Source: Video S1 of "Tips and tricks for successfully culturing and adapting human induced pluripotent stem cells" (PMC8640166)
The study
A methods guide to growing human induced pluripotent stem cells (iPSCs), made from skin fibroblasts, on feeder cells (irradiated human foreskin fibroblasts, HFF-1) and to moving them to feeder-free coatings and media. The authors' three lines were used; the line filmed is not stated.

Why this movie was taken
To demonstrate hand-harvesting of colony material for passaging and expansion. The protocol uses a stripper micropipette with 175 µm tips, under a stereomicroscope (SMZ-745T) with a live camera inside a laminar flow hood. The film shows the camera's monitor (Nikon, with on-screen menu) and some surroundings, so the view may shift or tilt. One live view, no fluorescent marker; brightness is only stereomicroscope contrast. No scale bar or elapsed-time clock; frame interval and playback speed are not given.

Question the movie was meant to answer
How is a colony handled with the micropipette, and what happens to it and its surroundings during the procedure?

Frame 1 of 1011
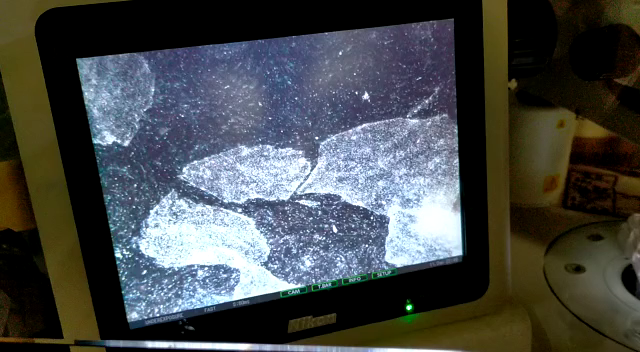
Human iPSCs grow as flat epithelial colonies, in which E-cadherin junctions bind neighbouring cells into a cohesive sheet and integrins anchor that sheet to the matrix or feeder layer beneath. Those contacts also support survival: in other human pluripotent cultures, fully separated cells often undergo actomyosin-driven blebbing and death, which is why passaging by hand moves clumps rather than single cells. The micropipette will test this balance, since harvesting must break the sheet's hold on its substrate while keeping enough cell-cell contacts within each piece.

The culture is now well expanded and apparently ready for passage. Several broad colonies scatter light as dense, finely granular sheets with sharp margins, as expected of tightly packed, largely undifferentiated cells, although without a marker pluripotency cannot be confirmed. Two large colonies nearly meet across a narrow cleft, probably growing toward fusion, though an earlier cut could leave a similar gap. The darker ground between colonies is speckled and probably holds sparse feeder fibroblasts with loose or dead cells; this view cannot prove that feeders are present. The washed-out patch on one colony is glare, so cell density cannot be judged there. No pipette tip is recognisable yet, and the sheets appear attached, giving the baseline before harvesting.

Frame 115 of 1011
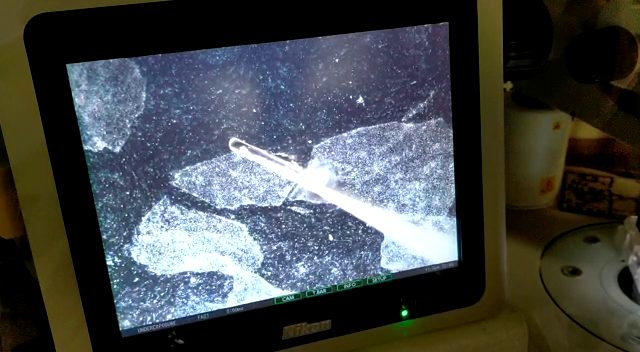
The colonies are still holding to the substrate as the micropipette comes down onto them. The tip starts as a blurred glow, then sharpens as it nears the culture plane, crosses the cleft and comes to lie along the upper margin of the middle colony. The bright patch I called glare was probably this tip, already entering out of focus.

Neighbouring colonies keep their outlines and spacing, so any force stays local and integrin adhesion elsewhere is holding. Beside the shaft, the middle colony's margin looks ragged, and its edge may be starting to lift: a tightly joined sheet would tend to peel as a flap rather than shed single cells. The glass hides much of this edge, though, and no free piece is visible, so detachment is not established.

If the tip is the 175 µm type, this colony spans roughly ten tip widths, or a couple of millimetres, so it would have to be divided into clumps for passaging.

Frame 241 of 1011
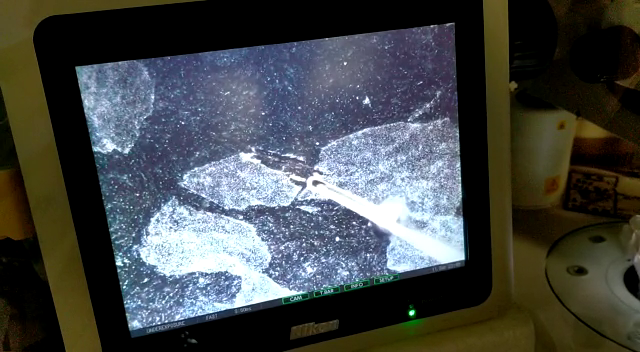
The middle colony is losing its hold on the substrate along its upper margin as the micropipette passes back and forth over the same strip. Each time the tip withdraws toward the large neighbouring colony, it exposes a dark track with ragged bright edges. After the later strokes this track looks broader, so the lifting I left open last time is now supported: this is real damage to the sheet, not just glass hiding it.

Bright material at the track's far end and along its rim is probably sheet that has been pushed up and folded, scattering more light because the cells are stacked. That fits E-cadherin junctions holding cells together as shear breaks their adhesion below. Some cells may also have been drawn into the tip or torn open, which this view cannot show.

The rest of the colony stays flat with little visible recoil. The damage is not confined to it, though: where the strokes cross the cleft, a short dark nick opens in the large neighbour's facing edge and stays open. The nick does not spread, so adhesion and cell-cell contacts still limit the injury to the line the tip scrapes, and the other colonies keep their outlines.

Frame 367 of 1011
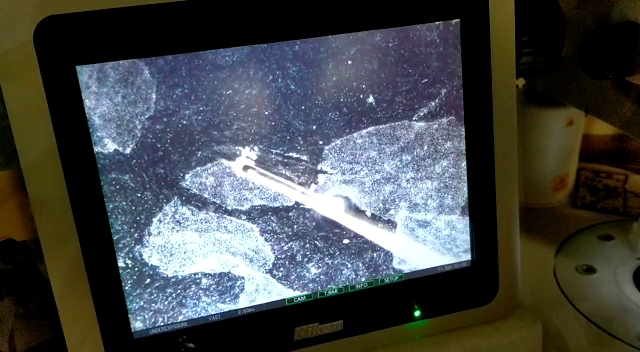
The middle colony is losing more of its attached upper margin, and the freed cells are gathering as a clump rather than dispersing. The tip pushes along the damaged strip to its far end, lingers there, then pulls back, exposing a broader dark track that reaches farther into the colony before the tip advances again. The bright, irregular mass at the far end has grown and stays behind on withdrawal, so that material has not been taken up and probably remains tethered or resting on the dish.

This strengthens the folding interpretation: E-cadherin junctions probably transmit the push through the epithelium, so it crumples as cell-substrate bonds fail. Thin strands along the track could be torn sheet, matrix or feeder remnants.

Below the stroked strip the colony remains flat and granular. The large neighbour is mostly intact, but bright fragments now sit at its nearest corner, either scraped from it or displaced from the middle colony. Cell survival cannot be judged here.

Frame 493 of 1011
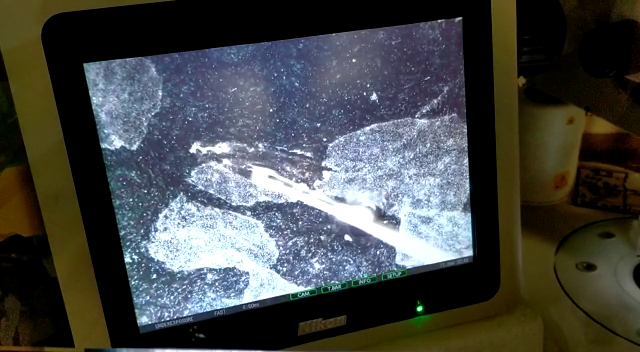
The middle colony is now being cut into strips, and its cells still come away as connected pieces. Early in this interval the bright folded mass shifts beyond the colony's far end, spreading into an elongated, irregular clump that stays there through the later strokes. It was therefore movable, with at most a weak tether, and its cells are still held together, probably by E-cadherin junctions and perhaps by shared matrix.

The tip then works deeper into the colony. One withdrawal exposes a narrow dark furrow roughly parallel to the first track. After the next push and withdrawal, the furrow is wider and a bright sliver of epithelium lies stranded within it. Cell-cell contacts have thus probably failed along the tip's path, while contacts within the sliver held.

The remaining sheet is narrower but flat, granular and apparently still attached, with no obvious wholesale peeling. Substrate adhesion probably still resists the pull. I see no clear uptake into the tip, and the neighbours keep their outlines.

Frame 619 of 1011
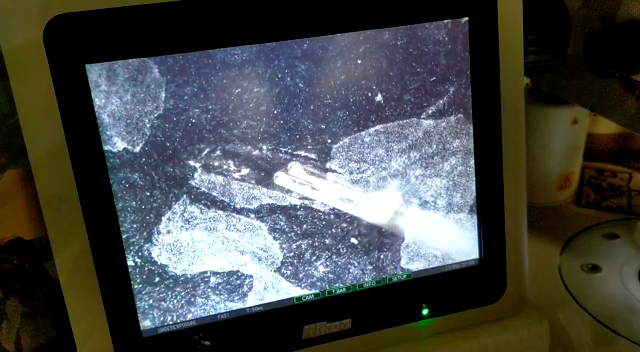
The loosened cells are now being collected. The tip first makes two more strokes along the furrow, and each withdrawal leaves a broad dark track where epithelium had been, while the detached clump still sits beyond the colony's far end and more scraped material gathers at the tip's end. The tip then turns onto the clump, which vanishes within a few frames: its far half disappears while the tip is still only over its near half, and nothing piles up ahead of the glass. A clump simply pushed would move away from the tip, so this strongly favours aspiration, with cells already freed from their integrin anchorage following the fluid into the opening. Only thin streaks and scattered fragments remain there. Glare still hides the tip's contents, so some of the mass may be stuck to its end rather than inside.

The colony's lower strip stays flat and granular, so the suction did not visibly peel cells still attached. Fine streaks in the cleared track are probably matrix, feeder remnants or torn cells. The neighbouring colonies show no obvious further damage, and nothing here shows whether the removed cells are alive.

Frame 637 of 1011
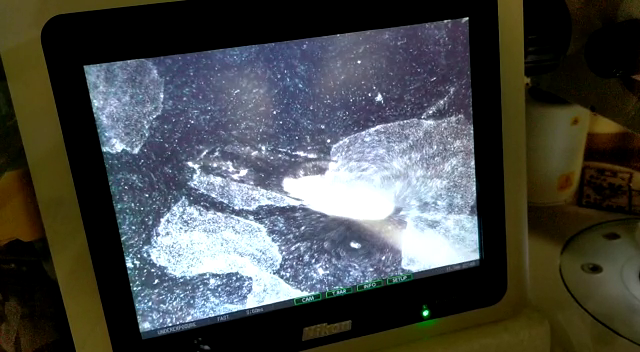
The large neighbour, rather than the middle colony, takes the new damage in this short interval. The tip swings to the cleft end of the track and slides slowly back along its upper edge, across the neighbour's nearest corner. As it lifts, the dark furrow there now runs on into the neighbour's margin, beside the short nick cut earlier. Cell-cell contacts and adhesion have probably failed along that narrow line only, because the sheet on either side stays in place.

The swing also uncovers several bright, irregular lumps at the track's near end, probably folded epithelium still joined cell to cell. They stay put while the tip is nearby, so any suction is too weak or too distant to draw them in.

The tip then blurs abruptly as it is raised, and both the neighbour's granular sheet and the ground beside it appear streaked in arcs. This is probably refraction by the disturbed surface of the medium, not cells flowing: a colony anchored by integrins would not swirl as a sheet. The lower strip and other colonies hold.

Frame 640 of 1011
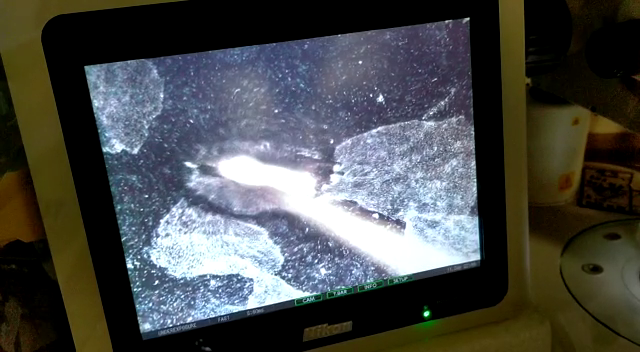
The attached cells show no clear response in these few frames, but the large neighbour now settles an earlier question. Its sheet, streaked in arcs a moment ago, is becoming granular again and follows the same outline, with two short dark notches and small bright lumps at its cleft-facing edge. Cells joined by cadherins and anchored by integrins could not have flowed and returned so quickly, so this strengthens the reading that the arcs were optical distortion by the medium's surface.

The disturbance has instead moved with the tip, which swings back over the middle colony as a broad, out-of-focus glare. The colony's remaining strip looks dim and smeared beneath it, but its outline is still traceable, so this is probably refraction or shadow rather than fresh cell loss. The dark ground uncovered beside the neighbour is not a new wound: its outline matches the open space that lay there before any scraping. No clump visibly enters or leaves the tip.

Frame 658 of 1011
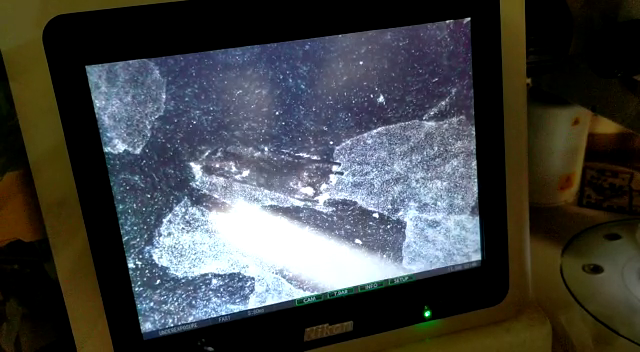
The middle colony's surviving strip is still attached, and its cells again form a flat, granular sheet now that the tip has moved aside, so its dim, smeared look a moment ago was refraction. The tip passes once more over the worked area to its far end and back, but out of focus throughout, then swings over the cleft toward the lower colony. The same fragments, lumps and strip edges are there before and after, so it was probably travelling above the cells and removed nothing visible.

Its departure gives the clearest view yet of the wound: most of the upper colony is gone, and the attached strip covers only about two-fifths of the colony's original area. Scattered bright fragments lie at the far end and folded lumps beside the large neighbour, whose cleft-facing edge carries two short notches. The pieces are probably small groups of cells still joined by cadherins and held by residual adhesions or matrix.

The gap beside the neighbour is natural open ground that was there from the beginning. The outer margins of the neighbouring colonies hold, and the bare track shows no visible closure, as expected if healing needs far longer than these strokes.

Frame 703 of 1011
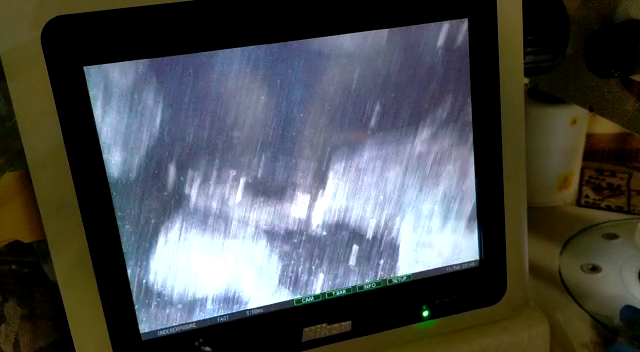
With the pipette gone, the surviving cells hold their positions: the middle colony's remaining strip stays flat and granular, and the wound neither widens nor closes. The folded lumps beside the large neighbour also stay put, so they probably keep some residual attachment. The lower colony, which the tip had hidden, reappears with a smooth, intact margin, consistent with the glass having passed above it.

At the middle colony's far end, though, one small bright fragment slowly separates and drifts outward. Nothing is pushing it, so it is probably a loosened cell clump that has lost its anchorage and is carried by residual flow in the medium, though debris is possible. Harvesting has therefore left some material behind.

Then every colony, lump and speck abruptly streaks in nearly the same direction while the monitor stays still. This is most likely blur from moving the dish, not cells flowing or detaching; whether it dislodged anything cannot be judged yet.

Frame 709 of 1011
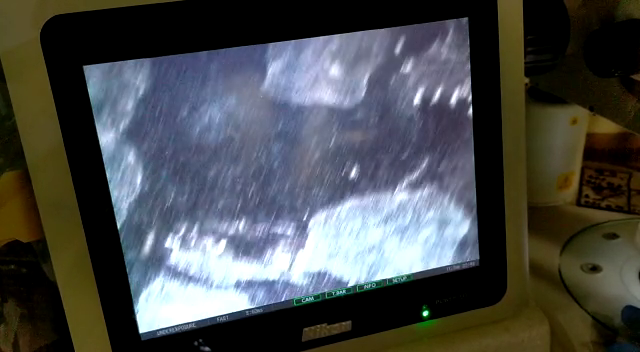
The colonies are riding with the dish as it is moved, and their adhesion holds. The middle colony's remnant, its folded lumps and the large neighbour all travel together, keeping their spacing and the cleft between them, which confirms that the streaking was dish movement rather than cell flow. The medium must lag and slosh over the cells, yet no sheet visibly peels and even the lumps keep pace, so they are probably still tethered by residual cell-matrix bonds or by junctions to attached cells. A loose fragment beyond the far end also keeps its place, though so brief a move may not shift a settled clump.

The shift brings in another colony with a fairly straight margin and an angular corner, and a row of compact bright lumps near it. They could be folded or piled-up cells from earlier scraping, or simply dense or dying clusters; their origin was not filmed here. A bright strand jutting from the large neighbour's margin may be a loosened flap. Blur still hides fine damage.

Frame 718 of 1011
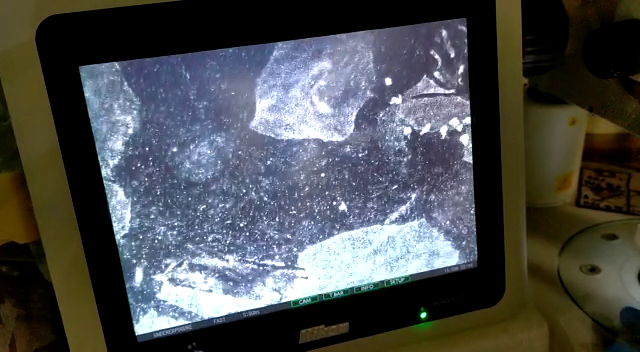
The colonies come through the move with their adhesion intact. As the dish slows and stops, the streaks shrink back to fine grain, and the middle colony's remnant and large neighbour keep their margins. The loose fragment at the remnant's far end behaves differently: for a moment it is compact and crisp while the colony beside it still streaks, so it is not moving rigidly with the dish. It is probably a free or barely tethered clump carried by the medium, although it ends up about as far from the remnant as before. Torn strips and dark furrows in the remnant look like the scraping damage already seen, with no clear new peeling.

The sharper view favours earlier scraping for the row of bright lumps. They lie along an abrupt margin of a further colony, which is crossed by a straight dark slit with curled strands beyond. Cadherin-joined epithelium cut free of its substrate would tend to roll and bunch like this, although dying clusters remain possible.

Nearer by, an uncut-looking colony has a bright crescent inside it, probably piled-up cells; differentiation is possible but unmarked. A faint, diffuse patch on open ground moves with the dish, so it is probably attached cells, perhaps feeders or a thin young colony.

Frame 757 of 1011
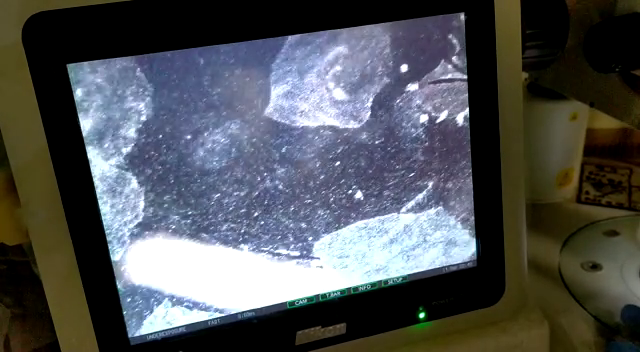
The attached cells hold steady until the micropipette returns, while the loose fragment beyond the middle colony's far end creeps slightly farther out and turns, its outline alternating between long and compact. Epithelium held by integrins would not do this, so the fragment is probably a free or barely tethered clump carried by residual flow, though debris remains possible.

The tip then comes in as a broad, unfocused glare over the remnant and the fragment's position. It is probably still above the culture plane, so renewed scraping or uptake cannot be claimed, and the fragment's fate is hidden.

As it arrives, all colonies and the faint patch shift together and soften. This fits a nudge of the dish plus distortion by disturbed medium, not cell migration. Two neighbouring colonies come further into view, meeting along a thin, dark line; their sheets have probably grown into contact without fully merging.

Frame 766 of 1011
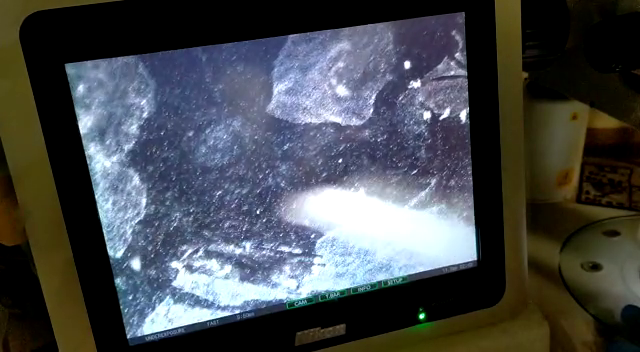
The middle colony's remaining cells have stayed attached through the tip's pass: as the glare slides off, their strip reappears flat and granular, with the torn slivers along its upper side and the folded lumps beside the large neighbour still in place. The tip was therefore probably passing above the cells rather than scraping, and any flow it stirred was too weak to peel epithelium held by integrins or to free the already damaged pieces.

The fragment whose fate was hidden is probably the bright, compact body now seen beyond the remnant's far end, close to the adjoining colony. If so, it was not taken up, and it barely moves while the tip withdraws, though it could still be a loose clump or debris.

The tip, still unfocused, now hangs over the large neighbour's margin near its possible loose flap. That colony may be the next target, but no new cut or lifting is visible, and glare hides much of the edge.

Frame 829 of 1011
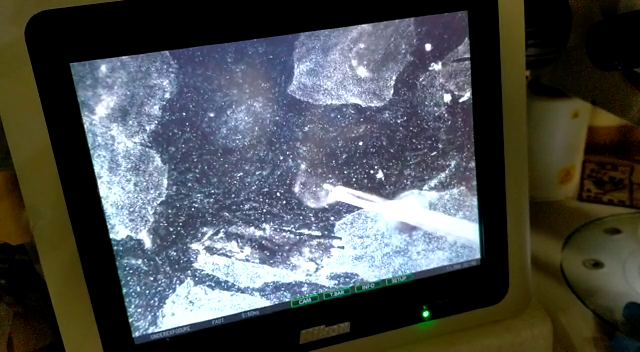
The harvested cells are probably being released. Once the micropipette comes down into focus over open ground beside the large neighbour, a faint wisp appears just beyond its opening, then grows quickly into a pale, curved, translucent body that was not on the dish before. A thin piece of epithelium, still held together by cadherin junctions, would look like this if pushed out of the lumen, and this strengthens the case that the missing clump was aspirated. Expelled medium carrying debris, or a strip of feeder layer or matrix lifted there, could look similar. Its cells, if present, have no visible attachment yet, and their survival cannot be judged.

My guess that the large neighbour was the next target is not supported: its outer margin reappears smooth as the tip swings clear, with only the earlier notches on its cleft side, and the bright bulge over it later is probably where the shaft crosses the medium's surface. The remnant and its lumps stay put, so any outflow is too weak to dislodge them. The loose fragment meanwhile drifts up against the corner of the adjoining colony and lingers there as an elongated piece; contact is visible, attachment is not.

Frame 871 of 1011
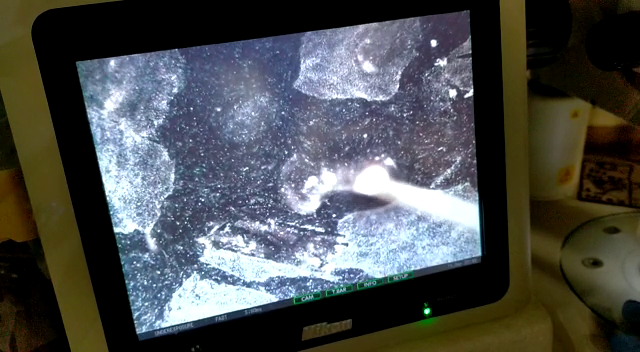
The harvested cells are probably being expelled as several small, cohesive clumps. One compact bright body appears inside the pale translucent one, a second follows next to the opening, and more irregular pieces gather there as the tip draws back. This stepwise arrival strengthens the release reading and, indirectly, the case that the missing clump was aspirated. Rounded air bubbles could also look bright, and local material could have been lifted, so cell identity is not proven.

The pieces stay close together rather than dispersing as a cloud of single cells, as expected if cadherin junctions survived passage through the lumen. The pale body also keeps its curved outline, which argues against a simple plume of expelled medium and favours a thin sheet or matrix. Integrin-mediated reattachment would probably need far longer than this, and viability remains unknown.

The surrounding colonies hold their margins; the swelling glare and dark patch by the large neighbour are probably the medium's surface distorting around the rising tip, not cell loss.

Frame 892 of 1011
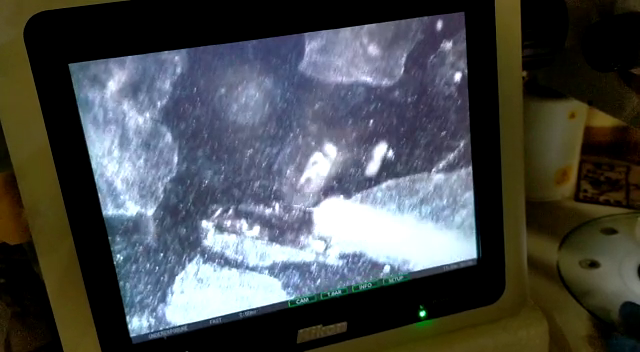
The released material now lies as at least two separate pieces: the curved translucent body with its bright lumps, and a compact oval body. The oval appears as the shaft slides off it, at the spot where the tip glared earlier, so it may have been expelled before this interval; the small speck beside it is older, having lain on the dish from the start. If these are harvested cells, cadherin junctions probably still hold each piece together, while shear in the lumen or at the opening may have split the material. The oval's smooth brightness also leaves a bubble possible.

As the tip lifts away, the dish is moved, and the pieces answer late. The colonies and ground specks streak first while the pieces are still sharp, and only then do the pieces streak after them. Objects anchored by integrins would move with the dish, so these are probably free in the medium, dragged along by it as the liquid catches up.

The dark patch beside the large neighbour vanished and its granular sheet returned, supporting surface distortion over cell loss. The remnant shows no clear new peeling, though the shaft hides part of it.

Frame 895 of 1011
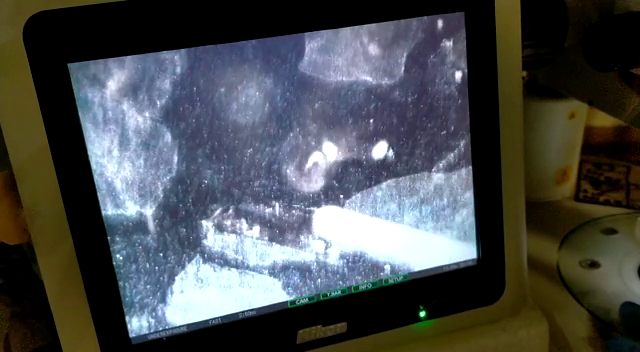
The expelled pieces keep moving although the dish has already stopped. While the ground specks and colonies hold their positions, the curved body and the oval both slide on in the direction of the dish movement, by roughly one tip width over the last few frames, without changing their spacing. Attached cells could not overshoot their substrate like this, so the pieces are probably still free and carried by the medium's momentum.

The translucent body now shows a bright, hooked rim around a paler interior, with a compact lump beside it. That would fit a thin piece of epithelium whose free edge has curled or folded, since cadherin-joined cells with no substrate anchorage tend to contract and roll, although lifted matrix or feeder layer could fold the same way. The oval could be a tight cell clump, but its smooth, uniform brightness keeps a bubble possible.

The large neighbour's margin and the remnant's visible parts hold, so the same flow does not peel cells that are still anchored.

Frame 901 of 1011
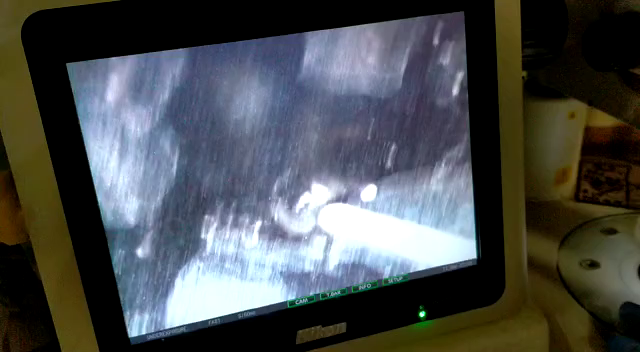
The attached colonies move with the dish, but the expelled pieces do not follow it closely, which separates anchored cells from free ones. Both bright bodies and the curved translucent one sweep together toward the remnant and the nearly still tip, keeping their shapes and spacing. At one moment they streak while the ground specks stay sharp, and by the end they are crisp while every colony streaks. The old speck beside the oval stays with the ground.

The fragment that came loose from the middle colony and drifted to the adjoining colony does the same: it too is crisp while the colonies streak, so it has not firmly attached there. Because material known to have left a colony moves like this, the bright pieces are most simply read as loose material carried by sloshing medium, and the release reading stands. Their rigid group motion would also fit bubbles floating together, or reflections on a tilting surface, so cell identity is still unproven.

Streaking hides any fresh damage to the remnant.

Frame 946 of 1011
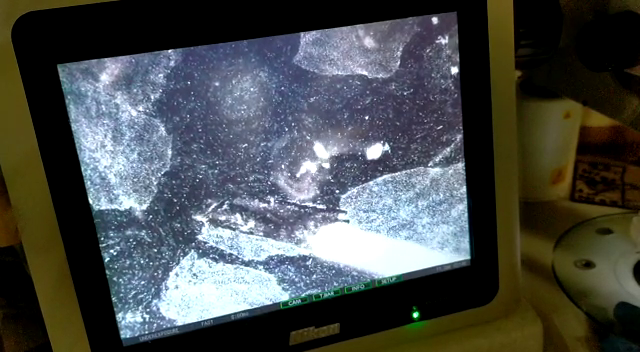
The attached iPSCs ride out the dish movement without visible new loss, and their sheets sharpen back into flat, granular epithelium. The middle colony's remnant keeps its torn slivers along the scraped track, and the large neighbour's outer margin is smooth, so integrin anchorage probably withstood the sloshing medium.

The released pieces behave as the opposite case. Once the dish has stopped, they swing back and forth together over the fixed specks, first by about two tip widths to either side, then by less with each cycle of roughly a dozen frames, until they are nearly still. This is a damped oscillation, as expected for unanchored pieces carried by sloshing medium. They come to rest close to where they lay on the dish before it moved, so on balance they travelled with it. A reflection of a fixed lamp in a level surface would not do that, which weakens the reflection reading; floating bubbles remain possible, but the pieces' outlines are increasingly irregular.

The pipette briefly uncovers folded lumps at the remnant's cleft end, still in place, then slides back over them. The glass hides whether it touches the cells, so neither renewed scraping nor uptake is established.

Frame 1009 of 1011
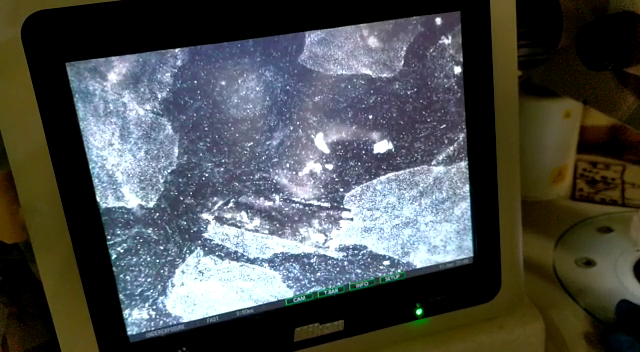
The surviving iPSCs stay anchored as the micropipette swings away from the remnant's cleft end and leaves the field, and the wound neither widens nor closes afterward. Its final pass thus produced no visible peeling. The uncovered folded lumps seem to bridge the remnant and the large neighbour's nearest corner, so cadherin-joined epithelium may still connect them, though overlapping flaps could look the same. The two dark notches in that neighbour's cleft-facing edge stay open and do not spread.

The released pieces remain on open ground without the tip, so they are not its glare. They hold nearly the same place against the ground specks while their outlines sharpen into angular, unequal lumps, with the pale curved sheet beside them. Round bubbles would not look like this; cohesive clumps sinking toward the plane of the culture would. Firm attachment is not expected yet: in other human pluripotent cultures, clumps of this kind had reattached as flat colonies by the next day [PMC3983606].

The movie therefore shows local detachment, very likely uptake and probable release of cohesive pieces, with surrounding adhesion largely preserved. Viability, reattachment and regrowth remain unshown.

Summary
Human iPSCs form epithelial sheets, held together by cadherin junctions and anchored below by integrins; harvesting must break the anchorage while sparing enough junctions to yield clumps. These mechanisms are known from other work. The film has no elapsed-time clock, so times are frame numbers.

At frame 1 the colonies lie flat and apparently attached. From about 115 to 493, repeated strokes strip the middle colony's upper side and, by about 205, nick the large neighbour's cleft-facing edge. Freed cells bunch into a folded mass, which shifts beyond the colony's far end, and a later furrow strands a sliver of sheet. At about 583–587 that mass vanishes into or onto the tip, very probably by aspiration. The tip then cuts a second notch in the neighbour (between 619 and 637). At 658 a lower strip remains, about two-fifths of the colony's original area, with torn fragments and folded lumps. The dish is moved (about 703–718) without obvious peeling, though one fragment drifts free. At 809–885 a pale sheet and several bright pieces emerge beside the tip's opening over open ground. When the dish moves again (889–946) they lag, overshoot and swing to rest near their old place on the dish, as loose pieces in sloshing medium would. The wound shows no closure by 1009.

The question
The movie answers this largely. The micropipette works first as a scraper: it pushes back and forth through an attached colony, lifting the upper side as cohesive strips and folds (frames 115–575) and leaving a strip still attached (658, 1009). It then collects: the detached clump's far half disappears while the tip is over its near half (583–587), although cells are not seen inside the lumen. It finally probably delivers, as cohesive pieces appear one after another at the opening (809–871). Their later motion and irregular outlines favour loose clumps over reflections or bubbles, but cell identity is not proven. The surroundings mostly hold: other colonies keep their outlines, but the large neighbour is notched twice and fragments remain in the cleared track. Survival, reattachment and growth after passaging are not shown.

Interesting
First, the cut strip shows little visible recoil; its uncut lower margin still matches its starting position after the strokes. Strong substrate adhesion may hold it, or tension within the sheet may be low. The observation is moderately secure, the cause uncertain. Laser cuts with recoil measurements, with and without integrin or myosin inhibition, would separate these.

Second, some colonies lie side by side without visibly merging, across the narrow cleft at frame 1 and a thin dark line at 757. Contact may be recent, matrix or feeders may intervene, or the cleft may be an old cut. Confidence is low. Time-lapse imaging with E-cadherin, laminin and fibroblast staining could tell.

Third, dish movement sorts anchored from free material. Strands and folded lumps in the track ride with the dish (703–1009), whereas the drifting fragment and the released pieces lag behind it. The attached remnants could reseed the wound, or be only matrix or feeder debris; the free pieces could found new colonies or be lost. The difference in motion is fairly sure, identity is not. OCT4 and viability staining, then following both for days, would test regrowth.

